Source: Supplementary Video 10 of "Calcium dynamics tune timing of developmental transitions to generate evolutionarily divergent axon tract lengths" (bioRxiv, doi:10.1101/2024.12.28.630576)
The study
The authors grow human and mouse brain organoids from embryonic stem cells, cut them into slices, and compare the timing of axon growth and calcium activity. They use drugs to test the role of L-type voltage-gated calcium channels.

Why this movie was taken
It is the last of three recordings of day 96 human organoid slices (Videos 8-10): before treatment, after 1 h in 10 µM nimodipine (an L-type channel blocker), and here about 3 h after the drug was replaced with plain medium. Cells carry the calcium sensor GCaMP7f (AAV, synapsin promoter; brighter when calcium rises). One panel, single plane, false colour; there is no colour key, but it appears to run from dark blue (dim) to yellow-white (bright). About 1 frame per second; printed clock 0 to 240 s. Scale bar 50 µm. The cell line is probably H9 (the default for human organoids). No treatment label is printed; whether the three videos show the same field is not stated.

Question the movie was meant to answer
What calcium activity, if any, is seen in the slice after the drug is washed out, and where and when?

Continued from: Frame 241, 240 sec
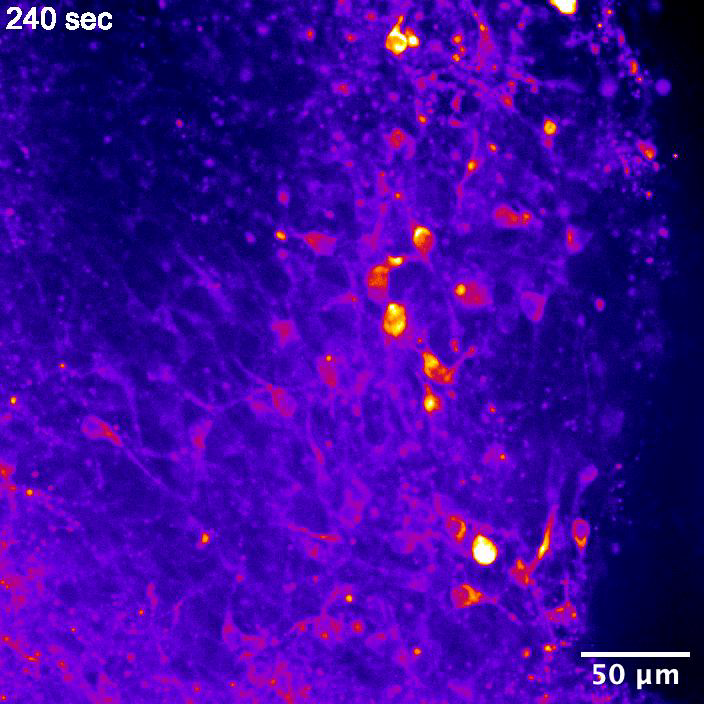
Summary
Young neurons at the rim of this human organoid slice express GCaMP7f and repeatedly raise and clear calcium, each largely on its own schedule. Depolarisation probably opens voltage-gated calcium channels, and pumps and exchangers then clear the calcium. Some cells were already active at 0 s: the upper cell of the central chain and an upper-rim soma were bright and fell by 17 s, and a deep lower neuron stayed raised to about 35 s. The middle chain cell saturated from about 30 s and declined slowly until about 90 s, while the lower one flared briefly at 38 s. The upper chain cell saturated again at 77–95 s and 196–215 s. The lower cell, brief at first, later stayed high from 136 to about 175 s, overlapping a second long rise in the middle cell. The upper-rim soma rose again from 101 s and from 218 s, and the deep lower neuron flashed at 81 s and then stayed up from 126 to 200 s. Other somata and neurites, deep and along the edge, lit up in between, many of them more than once. The neuropil never surged as a whole.

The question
About 3 h after washout, calcium activity is present throughout the 240 s. It consists of staggered transients in individual somata and neurites, lasting a few seconds to over a minute and typically about 20 s, most prominently in the central chain, at the upper rim and near the lower edge. Some starts and stops fall close together, but across the cells followed they cluster no more than chance would give. The movie clearly answers whether, where and when activity occurs, although saturation hides peaks and a single plane misses cells. In the companion recordings, cells also fire before treatment (Video 8), whereas in nimodipine (Video 9) no comparable rise appears in 240 s and the tissue only dims steadily. That pattern fits a reversible block of L-type-dependent activity. It does not prove one: the three videos appear to show different fields, their display scales may differ, the dimming in Video 9 may be bleaching, and there is no vehicle-and-wash control. Matched fields with such a control are needed.

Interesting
First, single neurons repeat long plateaus. Successive onsets were about 120 s apart in both the upper chain cell and the upper-rim soma, and many other repeats fell near 100–130 s, though some cells refired within 30–80 s. This could mean slow intrinsic excitability or recurring input. The repetition is clear; a rhythm is not, since 240 s holds only two or three cycles. In cultured cortical neurons, plateau depolarisations with or without spikes give strong calcium signals (PMC11452489), though much shorter ones than these, so the firing behind them is unknown. Longer recordings with tetrodotoxin, glutamate-receptor blockers and patch clamp would test this.

Second, the bridge and far soma beside the upper chain cell brightened during both recorded plateaus, but the far soma made its main rise about 5 s late in the first and rose alone at the end. They are probably separate neurons in contact, perhaps coupled; glare alone does not explain the lag. Volumetric imaging, dye filling and gap-junction blockers would help.

Third, chain cells settle at a moderate signal between plateaus, while a few rounded bodies stay saturated throughout. The chain cells may carry more sensor or higher resting calcium; the round bodies may be dying. Confidence is low. Ratiometric or lifetime calcium imaging with a viability dye would separate these.

